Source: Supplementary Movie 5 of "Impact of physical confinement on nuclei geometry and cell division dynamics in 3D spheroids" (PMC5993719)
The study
The authors grow multicellular spheroids of HCT116 human colorectal cancer cells either freely in suspension or embedded in 1% low-melting point agarose, which physically confines them. They use 3D light-sheet fluorescence microscopy to examine nuclear shape and orientation, and cell division, in the two conditions.

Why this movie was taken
It is the live-imaging example for the confined condition; a companion movie shows a spheroid in suspension. The cells express histone H2B-mCherry, which labels chromatin (shown in greyscale; condensed chromatin is brighter). The single panel is a 3D visualization, made in Imaris, of a small region of a live spheroid grown in agarose for 24 hours. Per the methods, image stacks with 1 µm steps were acquired from the spheroid periphery inwards every 4 min. The printed clock (h:min:s) runs from 00:00:00 to 02:05:05. Scale bar 4 µm. Some video frames are repeats.

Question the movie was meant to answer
How does chromatin change over time as a cell divides inside an agarose-confined spheroid, and how long does each step of mitosis take?

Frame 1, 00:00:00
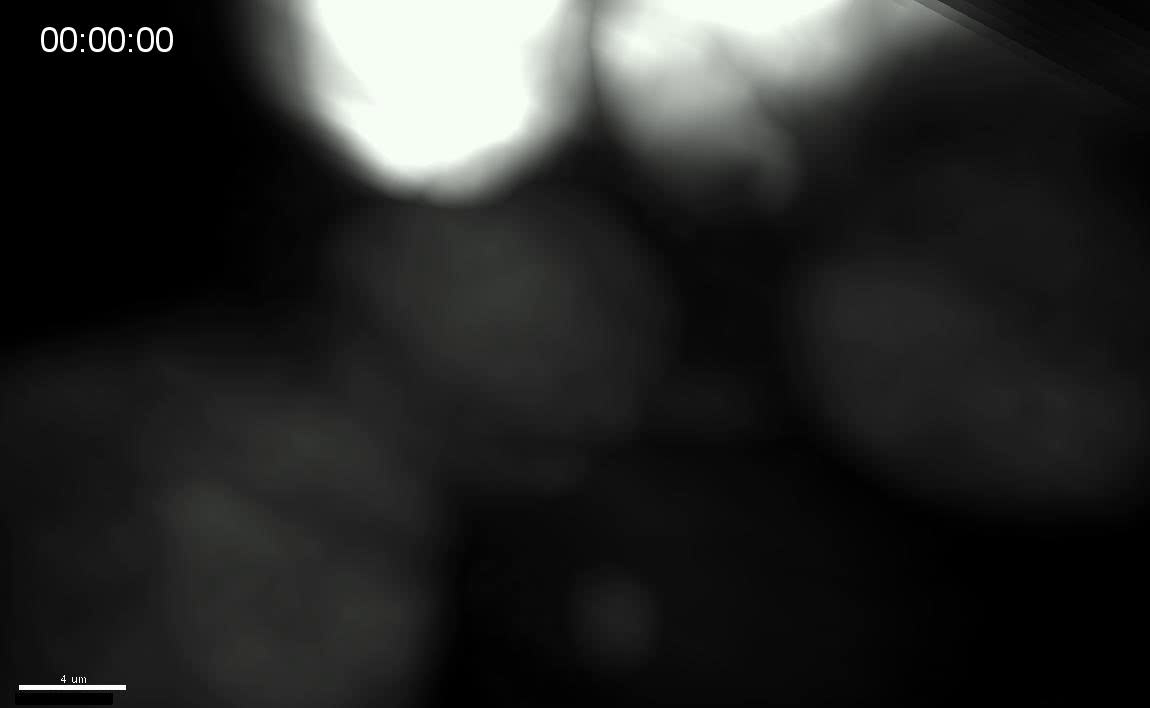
These HCT116 colorectal cancer cells are packed into a spheroid that has grown for 24 hours inside agarose, a gel that resists the spheroid's expansion. H2B-mCherry sits in the nucleosomes, so it shows only chromatin; the cytoplasm, membranes and spindle fill the dark spaces unseen. In a normal division, condensin compacts the replicated chromosomes, the nuclear envelope breaks down, the spindle aligns the chromosomes into a plate, and the anaphase-promoting complex releases the sister chromatids once every kinetochore is attached. In other systems, confinement that hinders mitotic rounding can delay or distort these steps, so the movie asks how they proceed here and how long each takes.

For now, most cells in view appear to be in interphase: their nuclei are smooth-edged with diffuse, weak H2B signal, including a rounded central nucleus about 12 µm across, and I see no clear metaphase plate or separating chromatids. Two or more much brighter chromatin masses lie beside it. They could be more condensed, but higher H2B-mCherry expression or dying cells are possible too, and saturation hides their internal texture. A faint body about 3 µm wide is perhaps a micronucleus, an apoptotic fragment or the edge of a deeper nucleus.

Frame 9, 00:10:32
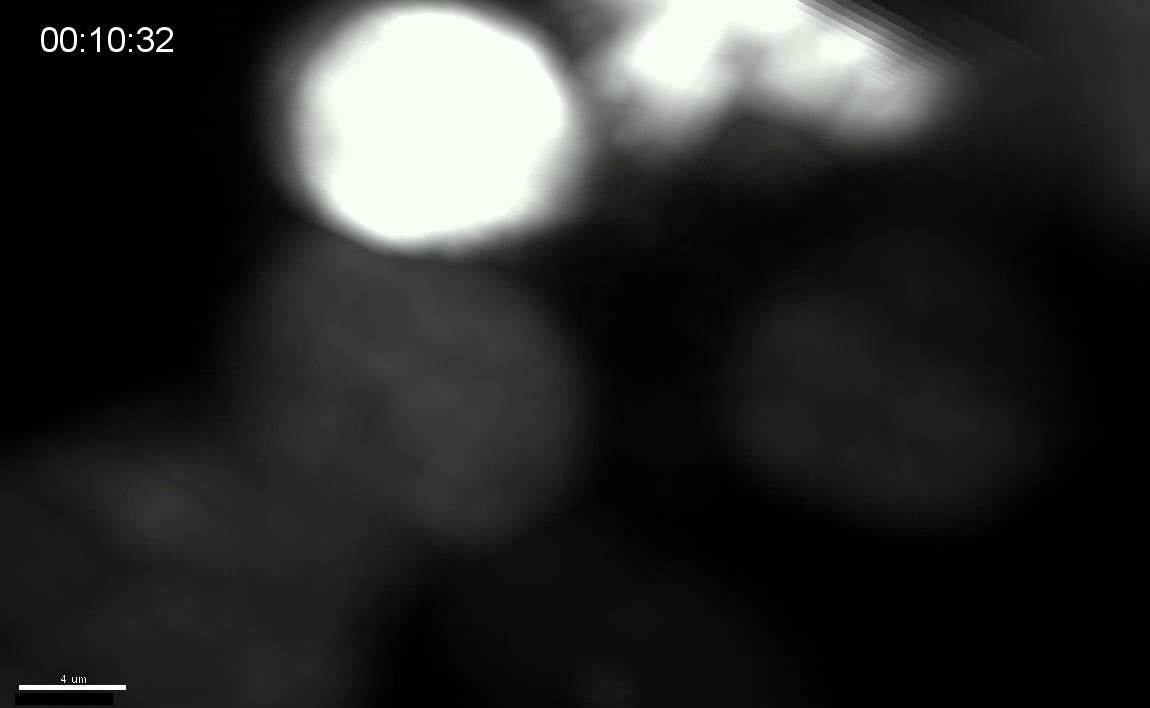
No cell visibly enters or completes mitosis in these ten minutes. The central nucleus keeps a smooth outline and weak, faintly mottled H2B-mCherry signal, so it is most likely still in interphase; condensin-driven compaction would make it brighter and break it into threads.

The brightest mass is now almost wholly in view as a compact, rounded body about 9-10 µm across. It neither thins into a plate nor splits, but saturation leaves a rounded prometaphase mass, a strongly expressing interphase nucleus and a dying pyknotic one all possible. Its bright neighbour shows uneven clumps and lobes, which would fit condensed chromosomes before alignment or fragmenting apoptotic chromatin.

Most nuclei shift the same way by roughly 2-3 µm, suggesting that the spheroid is drifting or turning rather than cells migrating singly. The right-hand nucleus's changing outline probably reflects this too. The small body fades, perhaps out of the imaged depth, so its identity remains open.

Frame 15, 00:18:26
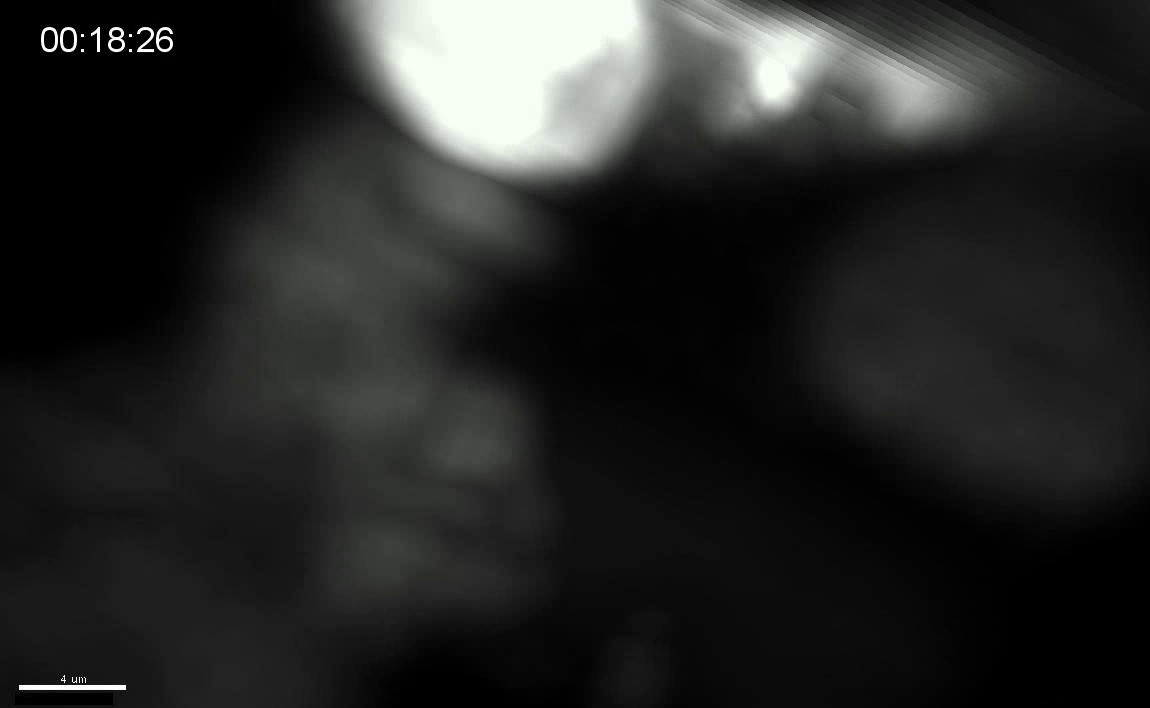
The central cell has probably entered mitosis. Its chromatin was a smooth, rounded mass at 10:32, became straighter-edged and patchier by 14:29, and by 18:26 has broken into slightly brighter bands and clumps, with a deep notch on one side. This is what I would expect if condensin is compacting the chromosomes and the nuclear envelope has broken down, letting microtubules reach the kinetochores: late prophase passing into prometaphase. The envelope and spindle are unlabelled, so both are inferred, and roughly 4-minute sampling brackets the transition only loosely. The earlier interphase call may have missed early prophase.

Drift alone explains this poorly: the right-hand nucleus and the brightest mass shift together by several micrometres yet keep smooth outlines, while the central chromatin's edge retreats the other way. A change in imaged depth or an overlapping nucleus could still add to its irregular, roughly 17 µm spread. No plate has formed.

The brightest mass stays rounded and undivided, perhaps a strongly expressing nucleus; its clumped neighbour remains ambiguous.

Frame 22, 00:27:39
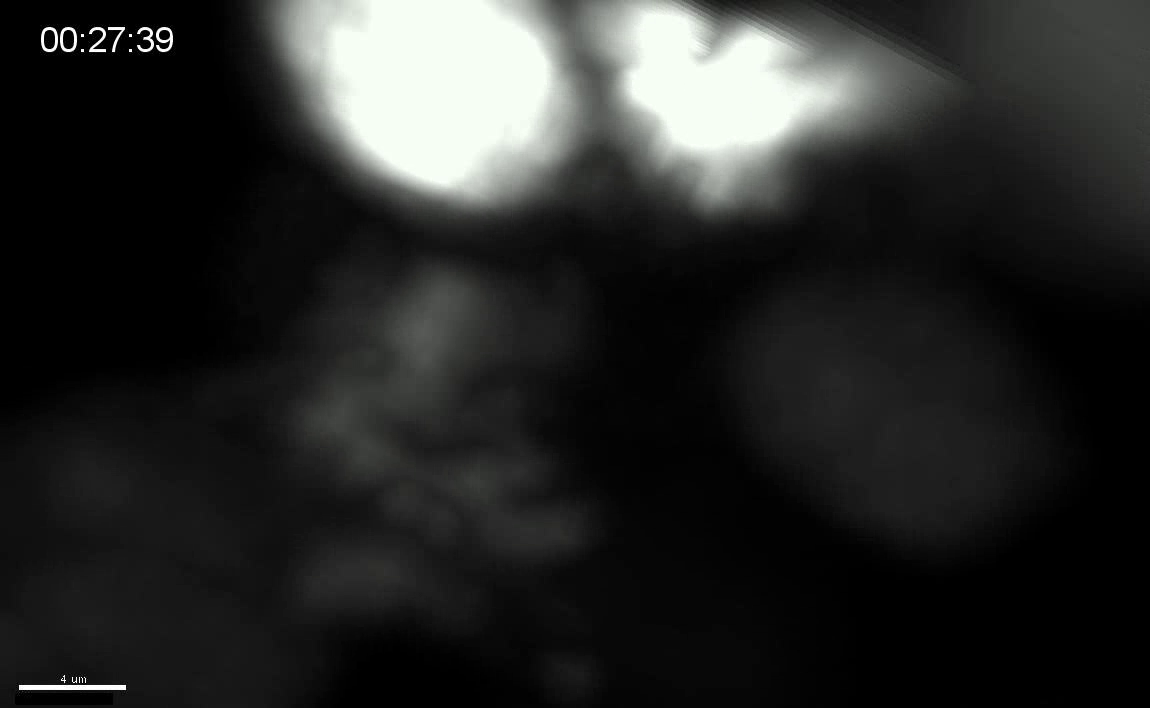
The central cell still looks most like one in prometaphase. By 23:42 its chromatin has separated into thick bars with dark gaps between them, and by 27:39 these have given way to shorter, irregular clumps and bands. Spindle microtubules, which are unlabelled, are probably pushing and pulling condensed chromosomes as kinetochores gain and lose attachments. The chromatin's spread has narrowed from about 17 to 13 µm, which could be early congression, but no plate exists about nine minutes after condensation became clear. That is not in itself evidence of a confinement delay. The signal remains weak for condensed chromatin, so a change in imaged depth or overlapping nuclei could explain part of the rearrangement.

The bright neighbour, drifting further into view with the surrounding nuclei, now shows a jagged margin with finger-like projections. These resemble protruding chromosome arms, so mitosis becomes likelier than apoptosis, whose fragments are typically smooth and round. The brightest mass remains rounded and undivided.

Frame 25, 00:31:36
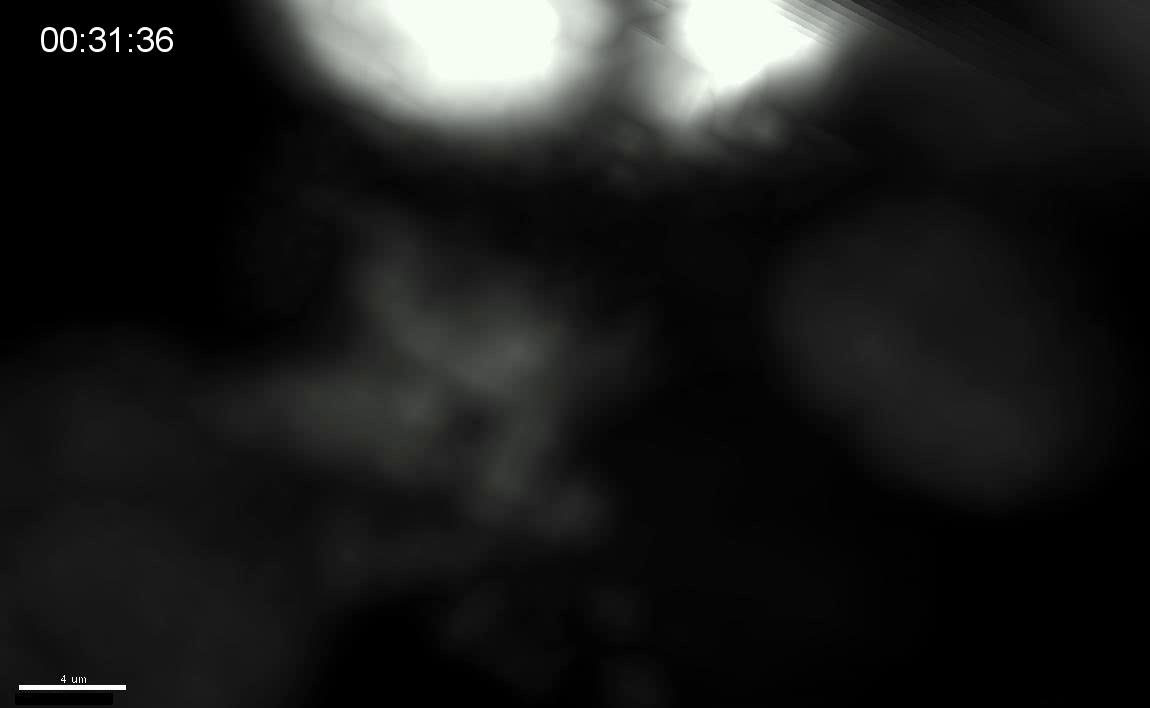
The central cell still appears to be in prometaphase: its chromatin has rearranged again without forming a plate. The short clumps seen at 27:39 have been replaced by broader, joined bands around a small dark gap, with one arm reaching toward the neighbouring nucleus. Unlabelled microtubules are probably still repositioning the chromosomes, about 13 minutes after condensation became clear. The chromatin now spans roughly 15 µm, so the earlier narrowing was not sustained congression. Faint bodies 1-2 µm wide beyond the main mass could be unaligned chromosomes, apoptotic fragments or chromatin from a deeper cell.

The bright neighbour has lost its finger-like margin and now shows small, rounded lumps beside its core. These could be scattered chromosomes, but they weaken my preference for mitosis over apoptosis.

The bright masses and right-hand nucleus shift together by 2-3 µm, the former partly back out of view. This again suggests movement of the whole spheroid, and a changed imaging depth could explain part of the rearrangement.

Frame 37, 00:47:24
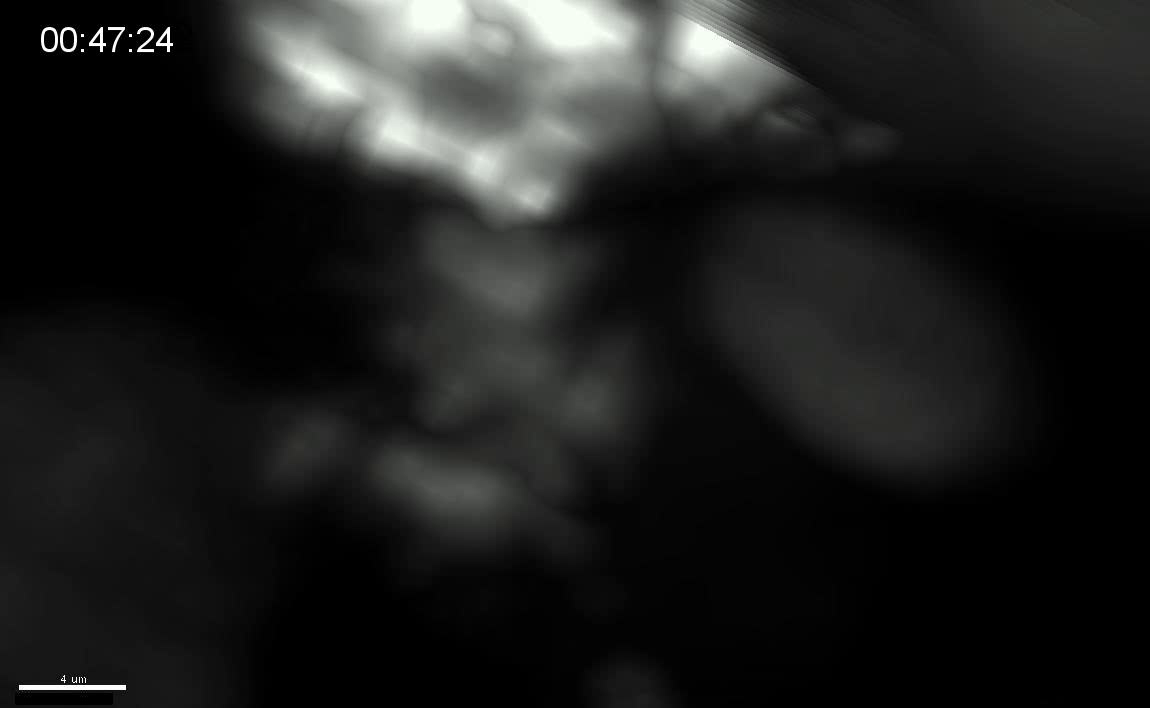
The brightest cell now appears to be entering mitosis. Its chromatin was smooth and rounded at 31:36, became streaked by 36:52, separated into thick lobes by 39:30, and is now a jagged mesh of bars around a darker interior. Condensin is probably compacting its chromosomes, with prometaphase likely by now. Lower saturation could reveal texture, but not so easily the newly irregular margin. The earlier preference for a strongly expressing interphase nucleus may have been right until then; an already pyknotic one is now less likely, though apoptotic fragmentation remains possible.

The central cell showed short, rod-like pieces at 36:52, its most chromosome-like state so far, then separate clumps, and now a narrower column above a roughly 5 µm bar. I see no convincing plate or anaphase about 29 minutes after condensation became clear. Unattached kinetochores may be keeping the spindle checkpoint active, but an edge-on or partly imaged plate, or fragmentation, could also explain this. The right-hand nucleus drifts yet stays smooth, so whole-spheroid movement alone does not explain either change.

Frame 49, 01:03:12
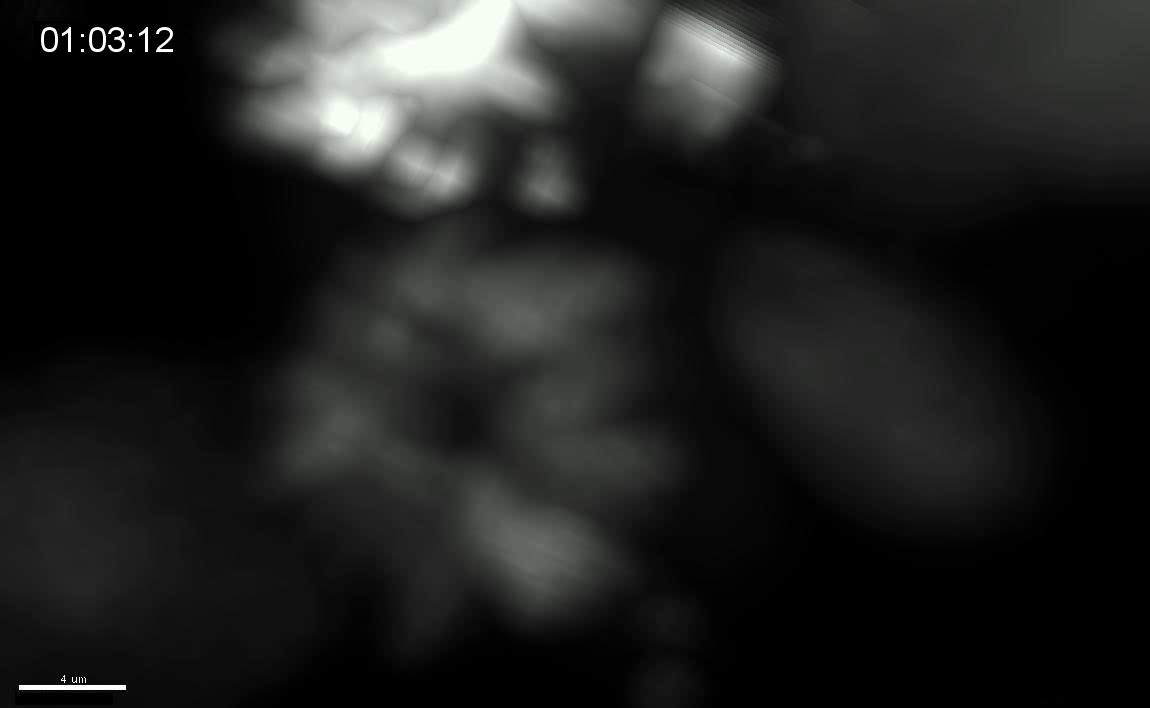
The central cell's chromosomes now form a ring, the arrangement expected when they gather around the outside of the spindle; in HeLa cells such a rosette forms within minutes of envelope breakdown and then becomes a plate (PMC5832872). The column and bar at 47:24 broke into scattered clumps by 52:40, joined into lobes by 55:18, and opened into a rosette by 01:00:34, now about 15-16 µm across around a roughly 3 µm gap. Its unlabelled spindle probably points toward the viewer, so a plate would be seen face-on; that would explain why no bar has appeared. The ring resembles the study's own example of a metaphase plate in a confined spheroid, a broad ring about 15 µm across with an empty centre, so late prometaphase and a ring-shaped metaphase are both possible. A cell in the companion suspension movie also passes through an open ring, about 12 µm across, so a ring alone does not show confinement. About 45 minutes after condensation became clear there is no anaphase, consistent with an unsatisfied checkpoint.

The brightest cell has shed its mesh for streaks and then blocks 2-3 µm long at its margin, probably chromosomes not yet aligned, or apoptotic fragments. Its bright neighbour is now a compact, blocky mass of uncertain fate. Paired small bodies below the ring persist without joining it.

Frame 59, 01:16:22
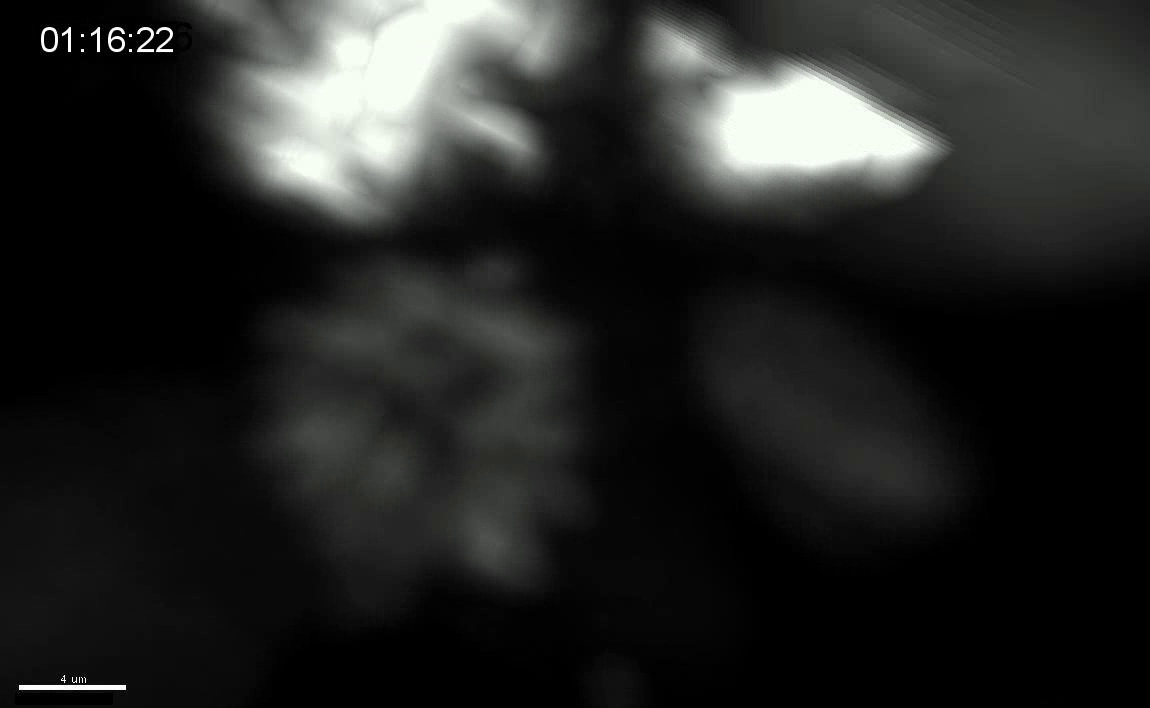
The central cell remains before anaphase, with its chromosomes drawing closer together: either prometaphase or a ring-shaped metaphase plate seen face-on. Its loose ring was about 15-16 µm across; it stayed star-shaped through 01:12:25 and is now a rounder cluster of finer rods about 12 µm wide, its gap smaller and less distinct. Kinetochore microtubules are probably pulling outlying chromosomes inward, but an earlier narrowing reversed, and a change in imaged depth could contribute. No sister chromatids have separated about 58 minutes after condensation became clear. In the study's suspension and other unconfined-looking examples, condensed chromatin divides within roughly 30-40 minutes, so this cell is slow. Confinement is one candidate: HCT116 spheroids confined in another device accumulated cells arrested in mitosis, with fewer bipolar spindles (PMC3848935). Light damage or chance attachment errors could also prolong the checkpoint.

In the brightest cell, a detached block became a short rod by 01:12:25, and the mass now bears finger-like arms with no separate piece, perhaps because that chromosome congressed. This favours mitosis over apoptosis. Its bright neighbour expands abruptly into a saturated wedge, but the straight cut edge suggests that more of it has drifted into the imaged volume, so its stage stays unresolved. The right-hand nucleus remains smooth, in interphase.

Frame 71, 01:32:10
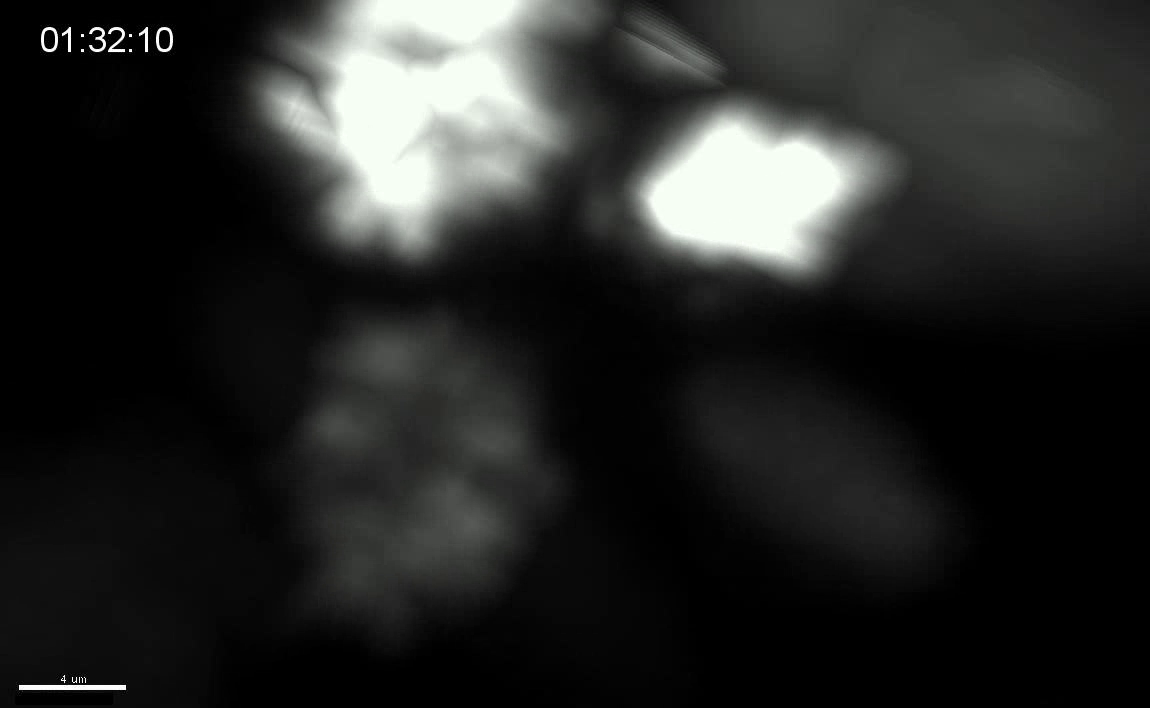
The central cell still has not entered anaphase; its chromosomes are held in a knobbly, dim-centred cluster, as in late prometaphase or a ring-shaped metaphase plate. The cluster first spread to about 13 µm at 01:20:19, then narrowed to about 10 µm, mostly between 01:21:38 and 01:24:16. Only one axis shortened that much: the other stayed about 12-14 µm throughout. That suits a ring tilting away from a face-on view at least as well as chromosomes being drawn inward. About 74 minutes after condensation became clear, no sisters have separated, so the checkpoint is probably still unsatisfied.

The bright neighbour, cut off by the edge of the imaged volume until 01:26:54, has drifted inward and is now exposed as a compact, angular mass about 10 by 7 µm with blunt projections. Closely packed chromosomes with protruding arms, perhaps approaching a tilted plate, fit this better than a smooth pyknotic nucleus, but saturation hides the interior.

The brightest cell keeps rearranging its finger-like arms without forming a plate, as in continuing prometaphase. The right-hand nucleus only drifts about 2 µm with its neighbours and remains in interphase.

